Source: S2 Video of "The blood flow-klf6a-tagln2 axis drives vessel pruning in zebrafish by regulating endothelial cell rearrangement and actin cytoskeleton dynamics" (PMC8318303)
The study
The authors use live confocal imaging of transgenic zebrafish embryos to study how the ventral capillaries of the caudal vein plexus in the tail are remodelled into the caudal vein, and what blood flow and candidate genes do in this process.

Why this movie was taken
It is one of five quick scans (S1 to S5 Videos, 48 to 58.5 hours post fertilization) recorded to measure blood flow velocity in two neighbouring branches of a vascular loop; this one is at 51 hours. The embryo is Tg(flk1:EGFP;gata1a:dsRed), with no treatment mentioned: endothelial cells (vessel walls) are green and red blood cells are red. Embryos were mounted in low-melt agarose without tricaine anaesthetic. Single panel, with no label marking the two branches. The printed clock runs from 0 to 10.008 s over 72 frames, about 0.14 s per frame. Scale bar 100 µm.

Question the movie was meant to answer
How fast do red blood cells move through each of the two neighbouring branches at this stage, and does the speed differ between them?

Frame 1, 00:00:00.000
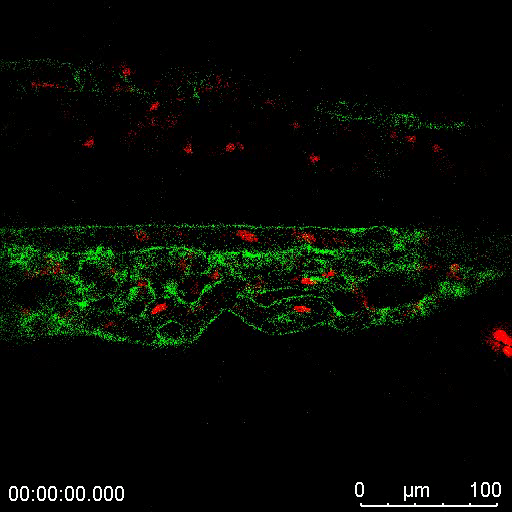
The tail circulation here is a closed loop. The heart drives blood tailward through the dorsal aorta, probably the straight tube at the top of the vascular band, and it returns headward through the caudal vein plexus below. The tissue tapers toward the tail tip, which gives the orientation. Fainter flk1:EGFP signal dorsally probably marks the dorsal longitudinal and intersegmental vessels.

At 51 hours the venous side is still a mesh: endothelial walls outline several irregular channels around avascular islands, rather than one caudal vein. Two ventral channels, an arched lumen and one dorsal to it, meet beside a notch in the margin. The arch is itself divided: a slim endothelial island, nearly 30 µm long, lies in its lumen and leaves a dorsal and a ventral arm. Either pair could be the measured loop; the branches are unmarked.

Parallel branches share the same pressure drop, so width, length and resistance should set how flow divides. Endothelial cells sense the resulting shear, and in other vascular beds poorly perfused branches often regress. The experiment asks whether such an imbalance exists here.

gata1a:dsRed cells occupy the aorta, the inner plexus and both ventral channels, and the arch's bright cell lies in its dorsal arm. One frame cannot tell flowing erythrocytes from lodged or resident cells, and gives neither speed nor direction.

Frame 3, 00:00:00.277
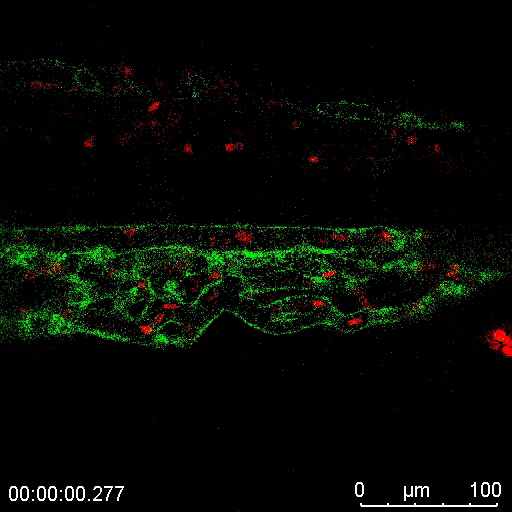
Blood is flowing quickly through the ventral channels, while several gata1a:dsRed cells in the inner plexus stay put. The erythrocyte in the dorsal arm of the arch is gone within one 0.14 s scan, and a similar cell appears about 43 µm headward, near the junction. If they are the same cell, its speed is roughly 0.3 mm/s. Others then occupy the channels headward of the notch, and new cells enter tailward. Sampling is too sparse to confirm identities or compare branches.

Several inner-plexus cells hold position across all three scans. They may be lodged, adhering or in near-stagnant segments. They may also be resident erythroid cells outside the stream, since central branches of this plexus are kept as a haematopoietic niche [PMC10706262]. Their dsRed therefore does not show that these segments are perfused. Immobile spots dorsal to the aorta are likewise not evidence of flow.

Cells in the aorta are replaced every scan, consistent with fast arterial flow. The flk1:EGFP walls keep their layout, as expected, since remodelling takes far longer.

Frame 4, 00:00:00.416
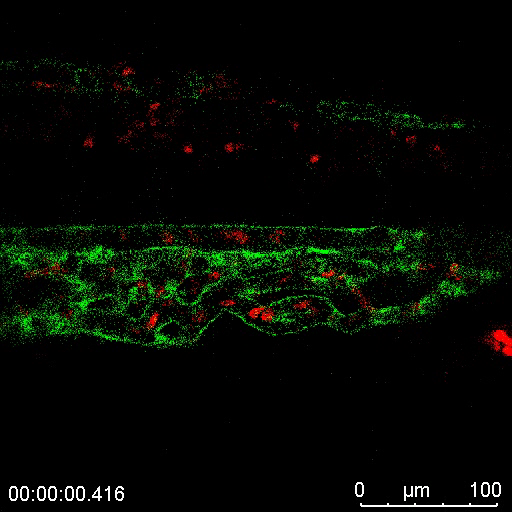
Venous return keeps streaming headward through the ventral plexus, now with erythrocytes close together. In the arched lumen tailward of the notch, the two separate gata1a:dsRed cells have left their positions. Two touching cells now sit at its headward end, where the two arms rejoin, a dimmer one lies behind them in the dorsal arm, and another is at the junction. Channels merging towards a junction would probably crowd cells like this, though chance spacing is also possible.

The speed remains uncertain. Linking the two earlier cells to the pair's leading cell and the dimmer cell gives about 0.3 mm/s, matching the earlier estimate. Linking them to the junction cell and the pair gives nearly 0.5 mm/s, and heartbeat pulsatility could allow either. The channel just dorsal to the arch holds only weak signal, but too few cells have passed to call this a branch difference.

Several inner-plexus dsRed cells still hold position while their neighbours move, which fits resident cells as well as lodged ones or stagnant segments.

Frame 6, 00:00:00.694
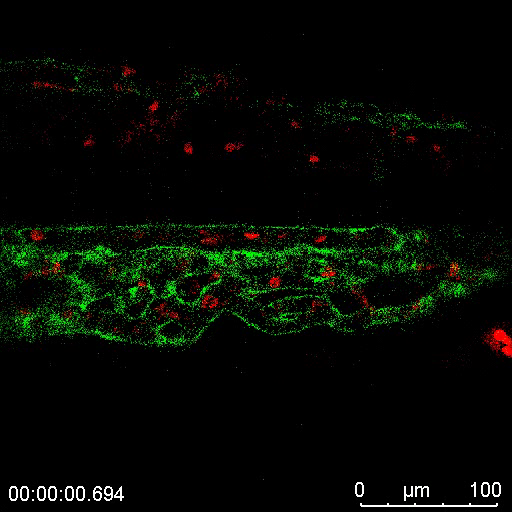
Red cells are being delivered to the two neighbouring ventral channels in bursts, and the channel dorsal to the arched lumen again carries one. A compact gata1a:dsRed cell sits in it, as one did at the start of the movie, so the weak signal in between reflected sparse sampling, not a closed branch. Meanwhile the touching pair has left the arch; a single cell crossed its tailward end midway through the interval, and now only weak signal remains there. Cells have collected headward of the notch, as expected if they passed the junction, though individual identities are lost.

Uneven partitioning of erythrocytes at upstream forks probably makes these supplies alternate, and the heartbeat may contribute. Cell number is therefore a poor proxy for speed, and one arrival cannot rank the branches.

Aortic cells keep being replaced, while several inner-plexus cells still hold position, so arterial inflow continues without mobilising them.

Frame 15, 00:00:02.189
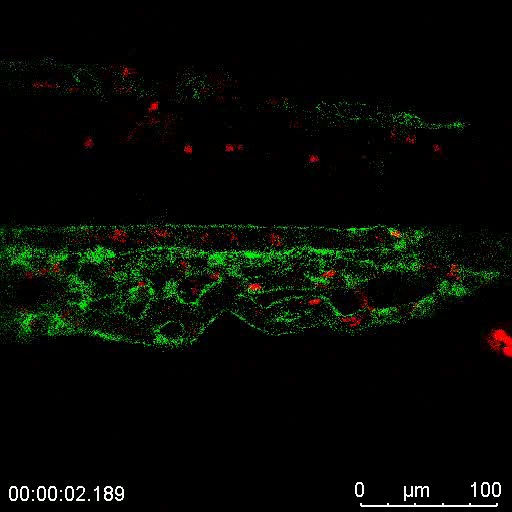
Both neighbouring channels, the arched lumen and the one dorsal to it, now carry successive gata1a:dsRed cells headward, so neither is shut. Inside the arch, cells pass the endothelial island along its dorsal arm, at 0.866, 1.633 and 2.053 s, while the ventral arm shows at most dim signal. That is an early hint of unequal division between the two arms.

In the arch, one possible track over three consecutive scans (1.633 to 1.906 s) advances about 15 µm per scan towards the junction, roughly 0.11 mm/s. In the dorsal channel, a cell seen at 1.906 s and the current one would give about 0.12 mm/s if they are the same cell, although no cell holds the midpoint in between. Nearest matches like these are lower bounds: at the earlier 0.3 to 0.5 mm/s, a cell would cover 40 to 70 µm between scans and be replaced by a follower. Neither set of speeds can be preferred yet.

Heart rates of 142 and 173 beats per minute have been reported at 48 and 50 hours [PMC8589177], which would leave only about three scans per beat.

Several inner-plexus dsRed cells have stayed put since the start, over 2 s and probably several beats, so a diastolic pause cannot explain them.

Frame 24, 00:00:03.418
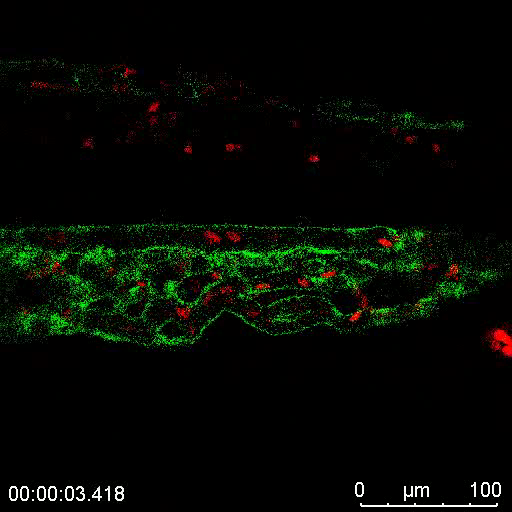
Both branches keep carrying blood headward, but the red cell supply now favours the channel dorsal to the arch. One or two gata1a:dsRed cells occupy it at nearly every sampled moment, whereas the arch fills and empties, and now holds only a dim cell near the junction and one approaching its tailward end. This shift from the early, arch-rich supply fits changing partitioning at upstream forks.

The ventral arm of the arch is not closed: at 3.281 s a bright cell lies beside the island on its ventral side, the first clear one there, while another sits at the headward end of the dorsal arm.

In the dorsal channel, nearest links between consecutive scans (2.599 to 2.735 s and 3.281 to 3.418 s) give about 13 and 20 µm, or 0.10 to 0.15 mm/s. They are only lower bounds, because both cells could have left and been replaced. In the arch, the last pair gives 0.09 or about 0.27 mm/s depending on which cell is matched, so a speed difference remains unresolved.

One dsRed cell beside the tailward end of the dorsal channel stays fixed while others stream past. It probably adheres to the wall, sits in a side pocket or lies outside the lumen, since a plug in that stream should block them.

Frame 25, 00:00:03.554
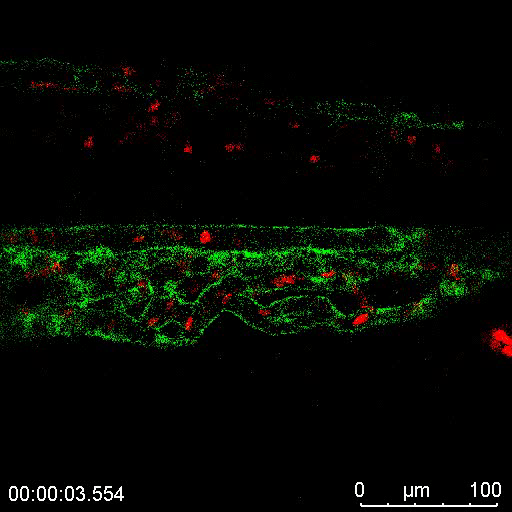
The arch exchanges its cells within one scan. Its two signals lie about 8 and 4 µm tailward of the previous pair, and replacement explains this better than a reversal: the gata1a:dsRed cell that was approaching the arch at 3.418 s would reach the present near-junction position by moving about 67 µm headward, at roughly 0.5 mm/s. A new, larger and brighter cell has taken its place at the tailward end. A brief stall or reversal, as low-pressure venous branches might show between beats, is the alternative. The earlier near-junction cell could be the one now beside the notch apex, at about 0.17 mm/s, or could have travelled further.

In the dorsal channel, the tailward erythrocyte of 3.418 s may become part of an elongated signal 11 to 14 µm further on, at about 0.1 mm/s, or it may have run to the notch region at about 0.4 mm/s while new cells entered. The cell ahead of it has left that spot. The two branches therefore still cannot be ranked.

The dsRed cell beside the dorsal channel stays fixed while aortic cells are replaced.

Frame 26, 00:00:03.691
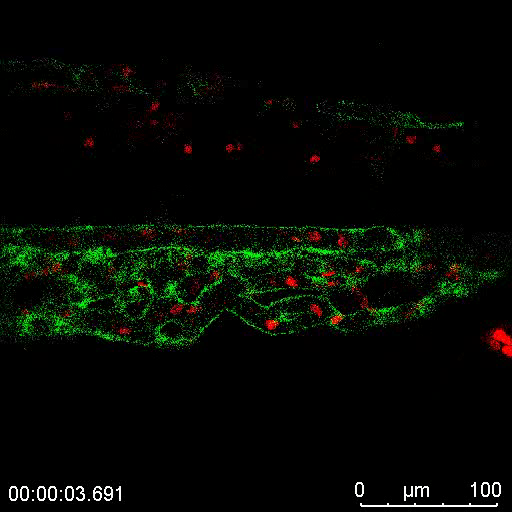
The arch has refilled in a single scan, and its ventral arm now carries a cell. The lumen held one gata1a:dsRed cell at its tailward end and one near the junction, and now holds three, the leading one at the headward end of the ventral arm. If the cells entered tailward and kept their order, the previous tailward cell, similarly bright, is now in front, having moved about 66 µm (nearly 0.5 mm/s). This matches the order-preserving link of the scan before. Linking it to the middle or last cell gives about 0.24 or 0.13 mm/s, but the cells ahead would then have to come from out of plane. The cells that were near the junction and notch apex have left, and two now lie headward of the notch, about 0.2 to 0.4 mm/s away. Fast transit, about half a millimetre per second, is therefore the simplest reading of the arch here.

In the dorsal channel, the elongated signal gives way to one compact cell about 5 µm tailward, so replacement or a brief stall are both possible. The neighbouring dsRed cell stays fixed. The branches still cannot be ranked.

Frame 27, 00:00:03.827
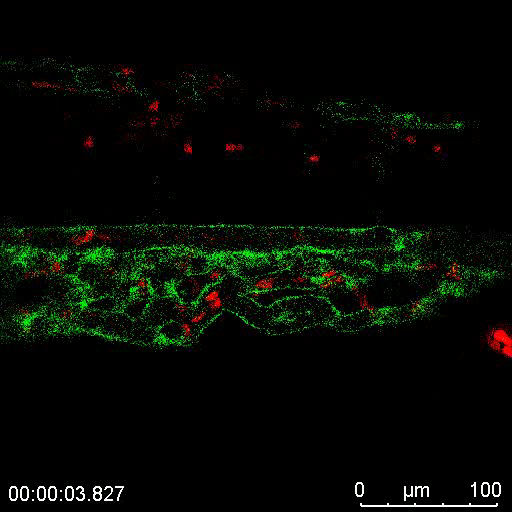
The arched lumen empties in one scan, giving the first good hint that it runs faster than the channel dorsal to it, at least in this phase of the beat. All three gata1a:dsRed cells have gone, and a file of about four now lies just headward of the notch. If the three passed in order, they moved roughly 0.5 to 0.7 mm/s, which favours the nearly 0.5 mm/s order-preserving match of the last scan. The fourth cell must come from the dorsal channel or out of plane, and some arch cells could have left the plane.

In the dorsal channel, the compact cell probably moved about 20 µm headward (0.14 mm/s), close to earlier links. If it instead joined the file past the notch, at over 0.4 mm/s, the gap would shrink. Lower resistance in the arch could explain a real difference, but one burst cannot establish it.

The inner-plexus erythrocytes and those beside the dorsal channel stay fixed, so even this surge does not dislodge them.

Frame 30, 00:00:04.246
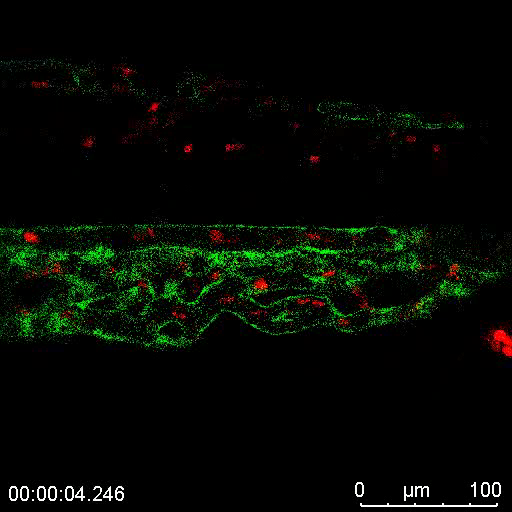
Red cells have re-entered both ventral branches, and the channel dorsal to the arch now shows that it can run fast too. A bright, compact gata1a:dsRed cell is near its tailward end at 4.110 s, and a similar cell lies about 41 µm headward one scan later. If they are the same cell, that is roughly 0.3 mm/s, more than twice the earlier links, so my hint that the arch is faster weakens.

The file headward of the notch had cleared by 3.973 s, when one cell was entering the arch. The arch held two at 4.110 s. Now two lie along its dorsal wall, a dim one ahead and another at its tailward end. Matching the 4.110 s pair to the junction cell and the dim one gives about 0.35 mm/s; local matches give 0.1 mm/s or less. The branches remain unranked.

The aorta carried few cells at 3.973 s but a crowd at 4.110 s, so supply is bursty, though uneven cell spacing could explain this as well as the heartbeat. The lodged inner-plexus cells hold position.

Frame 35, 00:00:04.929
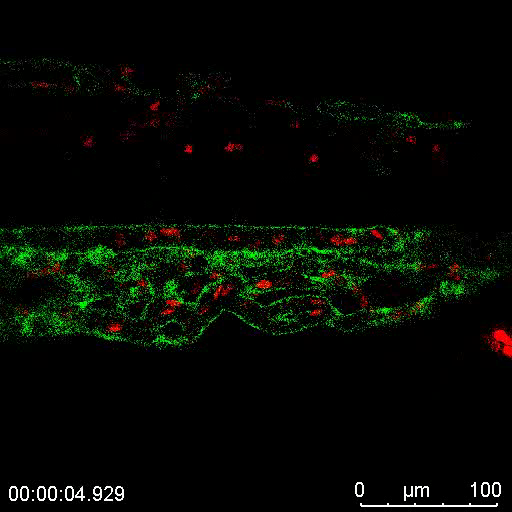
Both branches keep feeding the junction, and blood seems to advance in surges. Within one scan (4.246 to 4.383 s) the arch loses its gata1a:dsRed cells and a crowd appears headward of the notch, a jump of about 65 to 70 µm (about 0.5 mm/s) if the same cells moved. The arch refills by 4.656 s, and new cells reach the junction and beyond by 4.929 s. With the emptying at 3.827 s, surges come about 0.55 s apart. That would be 110 beats per minute, slower than the 142 to 173 reported near this age [PMC8589177], and three events at this sampling cannot establish a rhythm.

The intervals between these events do not give a firm slower speed. In the arch, the tailward cell moves at about 0.13 mm/s (4.656 to 4.793 s) if its nearest match is right. The dorsal channel gives 0.08 to 0.24 mm/s, its last link (about 0.24) falling in the latest surge unless cells were exchanged. The arch cells now at its tailward end could be replacements or barely moved. The branches remain unranked.

The cell beside the dorsal channel and the fixed inner-plexus cells hold through every surge.

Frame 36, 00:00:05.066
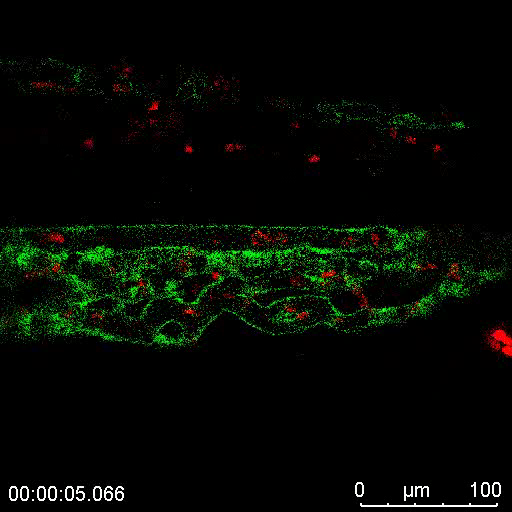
Blood drains headward past the junction while the arch refills behind it. Most of the gata1a:dsRed cells that crowded the notch and the channel ahead have gone, leaving one bright cell beside the notch and a few dim ones. If the cluster dorsal to the notch supplied the bright cell, it moved at about 0.2 mm/s; if the pair ahead became the dim cells, they ran nearer 0.4 mm/s. Some may simply have left the plane.

The arch still holds two cells, now in or near the dorsal arm and 10 to 18 µm nearer the junction. If they are the same pair, they moved at about 0.07 to 0.13 mm/s, but exchange for two followers would look the same. In the dorsal channel, the bright cell has gone and a dimmer one has entered behind it. The departed cell needed at least about 0.2 mm/s to reach the dim signal near the notch apex. This interval therefore slightly favours the dorsal channel, but replacement in the arch would erase that difference.

The aorta's headward stretch has few cells, so delivery remains uneven. The fixed dsRed cells hold position.

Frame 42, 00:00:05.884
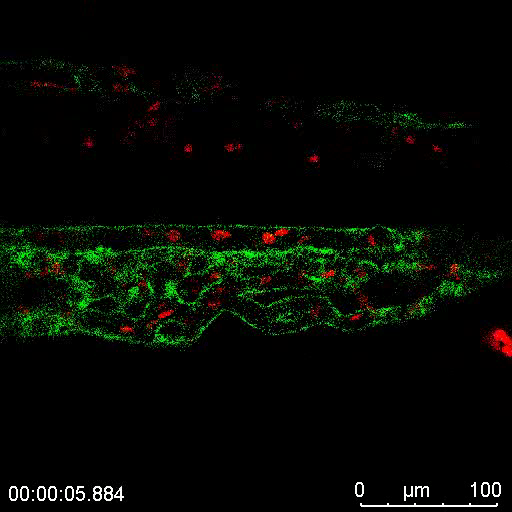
The arch now yields its longest possible cell track so far, mostly along the dorsal arm. A bright gata1a:dsRed cell probably enters tailward at 5.202 s, barely advances in one scan, then runs to the notch apex by 5.748 s at about 0.17, 0.12 and 0.15 mm/s. Equally bright cells follow each other here, so a chain of fast cells, each replaced by the next, could look the same. By 5.884 s the arch is nearly empty and elongated cells lie headward of the notch. If the tracked cell is one of them, it reached about 0.3 mm/s.

At 5.475 s signal also lies at the headward end of the ventral arm, so both arms admit cells, the dorsal one more often.

In the dorsal channel, a probable link to the notch region gives about 0.2 mm/s (5.338 to 5.475 s), against 0.17 in the arch. During the final surge, its one link gives only about 0.13, but the faster cell was already past the junction, where both streams merge, so the branches still cannot be ranked.

Aortic cells shift tailward, but their regular spacing allows about 0.3 or about 0.6 mm/s in the last scan. The fixed dsRed cells stay put.

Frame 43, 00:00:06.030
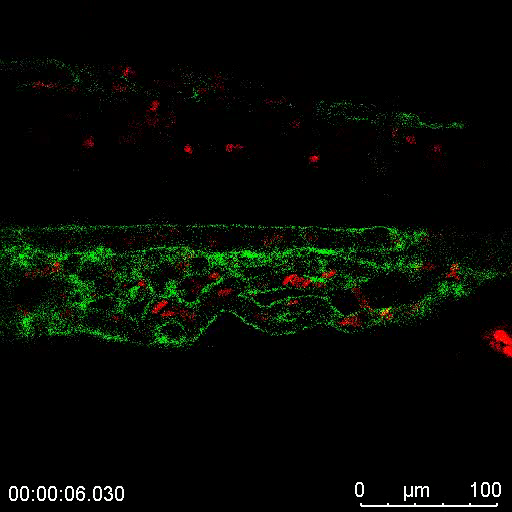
The dorsal channel now receives the larger batch of red cells. About two touching gata1a:dsRed cells lie headward of the fixed erythrocyte, where only faint signal was before, so they have probably just entered from tailward. If the dim cell ahead became the one now at the notch apex, it moved about 31 µm, or 0.2 mm/s.

The arch is also refilling, with two dim cells in the lumen and a larger signal at its tailward end. If its earlier pair kept order and the tailward signal is new, they moved at about 0.27 and 0.33 mm/s. Matching nearest neighbours gives 0.13 mm/s or less, so the arch could be faster or slower than the dorsal channel and the ranking stays open.

The bright aortic cells have given way to sparse, faint signal. A gap in delivery, cells out of plane or faster arterial flow could each explain this, so it cannot time the beat. The fixed cell beside the dorsal channel holds even as the batch passes, so it does not block that stream.

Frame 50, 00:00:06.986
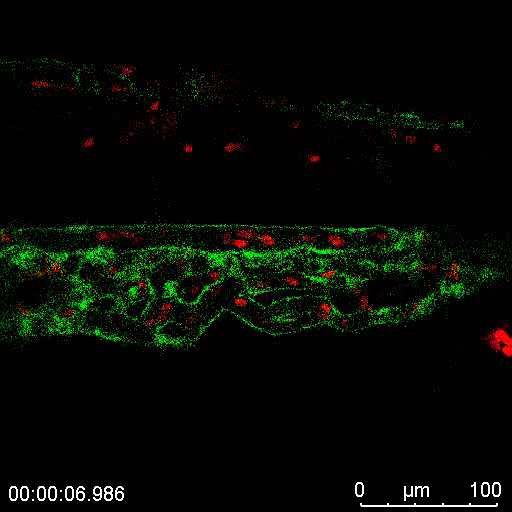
The arch empties and refills again, and for one scan its two arms can be seen working side by side. It still holds gata1a:dsRed cells at 6.303 s. At 6.440 s two cells flank the island, one in the dorsal arm and a brighter one at the tailward end of the ventral arm. Both have left by 6.576 s, when the outlet shows only one dim cell, so each probably ran at about 0.4 mm/s or more, or left the plane, and the arms cannot be ranked.

The arch refills by 6.713 s. Its signal lingers through the next scan, by staying or by replacement, then a cell reaches the junction by 6.986 s. If it is the same cell, it moved about 49 µm, or 0.36 mm/s. The dorsal channel held no clear cell near the junction one scan earlier, which favours this link.

From 6.030 to 6.303 s, the dorsal channel gives about 0.11 to 0.14 mm/s and nearest matches in the arch 0.13 to 0.19, but order-preserving links in the arch give about 0.25. In the last scan, the dorsal cell may have come from faint tailward signal at about 0.27 mm/s, but it could be newly arrived.

The aorta refills with cells, so its emptiness at 6.030 s was temporary. The dsRed cell beside the dorsal channel stays fixed.

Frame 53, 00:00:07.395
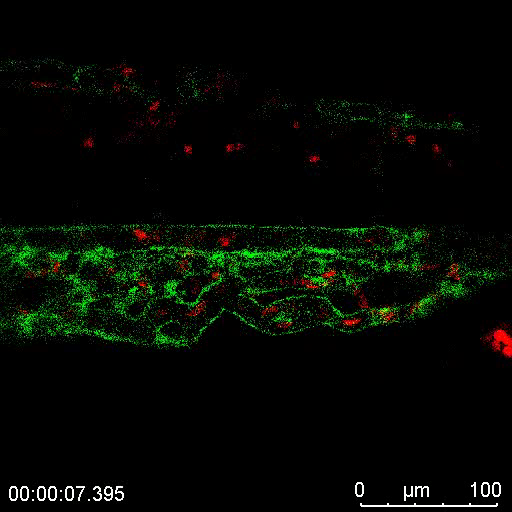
The arch completes another cycle of emptying and refilling. Its tailward gata1a:dsRed cell and the junction cell leave their positions by 7.122 s, while cells appear headward of the notch. If the junction cell is one of them, it moved at about 0.24 to 0.32 mm/s. By 7.259 s one bright cell has entered the arch. By 7.395 s two cells flank the island, one at the headward end of the dorsal arm and one in the ventral arm. The bright cell could have become either at only about 0.11 to 0.14 mm/s, so its route is unknown. More cells line up along the ventral margin tailward of the arch, so the next batch probably feeds in from there.

In the dorsal channel, the signal at 7.395 s lies about 5 µm tailward of the previous one, so replacement or a brief stall prevents a matched comparison. The branches remain unranked.

An aortic pair roughly keeps its spacing from 7.122 to 7.259 s if it moved about 93 µm tailward (nearly 0.7 mm/s), so arterial cells may be moving about twice as fast as nearest matches suggest. The dsRed cell beside the dorsal channel remains.

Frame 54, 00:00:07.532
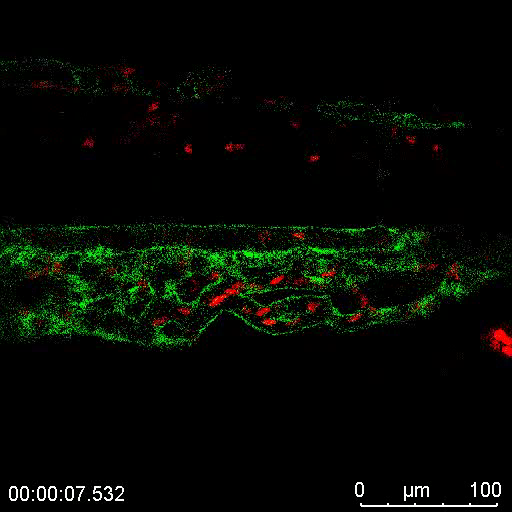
Both branches deliver a surge to the junction at about 7.53 s. Three elongated, nearly touching gata1a:dsRed cells now fill the outlet dorsal to the notch, where there was almost none one scan earlier. The file leads back to the mouth of the dorsal channel, which probably supplied at least its rear cell. If the channel's dim leading signal became that cell, it moved at roughly 0.3 mm/s, and the brighter signal behind it followed at about 0.18. If instead the file kept the order of the signals seen before, they ran at about 0.5 mm/s.

The arch probably contributed too. Its two cells, one from each arm, could reach the file at about 0.3 to 0.36 mm/s, with new cells taking their places. The bright cell now at the headward end of the ventral arm could have come from the cell waiting tailward of the arch, at about 0.43 mm/s. Brighter cells support replacement, but nearest matches give only 0.04 to 0.1 mm/s. The branches and the two arms remain unranked.

The last aortic pair does not clearly reappear with its spacing kept, so its speed cannot be checked in this scan. The dsRed cell beside the dorsal channel withstands this surge too.

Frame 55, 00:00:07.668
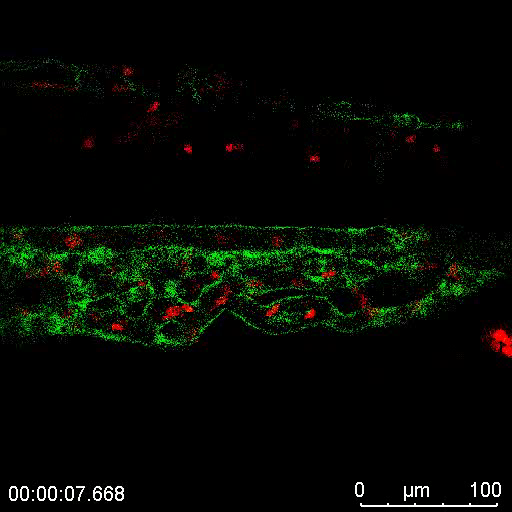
The surge carries on past the junction, and the outlet gives its most coherent reading so far. The front two gata1a:dsRed cells of the file probably become the pair now about 35 µm headward, still close together, at roughly 0.25 mm/s. This measures the merged stream, not either branch.

The arch keeps pace: its tailward cell probably advances to the former cells' neighbourhood (about 0.2 mm/s), while the cell formerly just tailward of the arch enters at about 0.25. The arch cells ahead could then supply the signals beside the notch at 0.23 to 0.28.

The dorsal channel's bright cell has gone without a bright replacement. If it reached the notch instead, it moved at about 0.3 mm/s, so the branches still cannot be ranked, even within one surge.

Two dim signals in the dorsal channel have hardly shifted, so some may be lodged or out-of-focus cells, making my 0.3 mm/s link from a dim signal in the last note less secure. The fixed cell beside them also stays.

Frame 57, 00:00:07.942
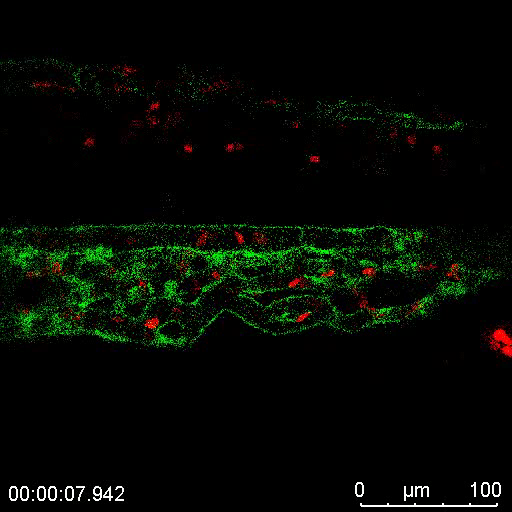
Both branches probably drain through the junction again, and the notch region is left almost empty by 7.942 s. If order is kept to 7.805 s, the leading arch cell reaches the notch at about 0.26 mm/s and the tailward one nears the junction, now at the headward mouth of the ventral arm, at a similar speed, though nearest matches give only 0.09 to 0.18. By 7.942 s one bright gata1a:dsRed cell lies well headward; if it came from the notch, it ran at about 0.43 mm/s.

The dim dorsal-channel signals have faded by 7.805 s, so they were probably passing or shallowly focused cells, not lodged ones as I suggested. One bright cell has since entered each branch, the arch's lying at the tailward end of the ventral arm. Neither has a traceable predecessor, so the branches remain unranked.

Nearest matches in the aorta allow a tailward shift of about 0.35 mm/s, but cells there are replaced so fully between scans that faster links fit as well. The dsRed cell beside the dorsal channel holds.

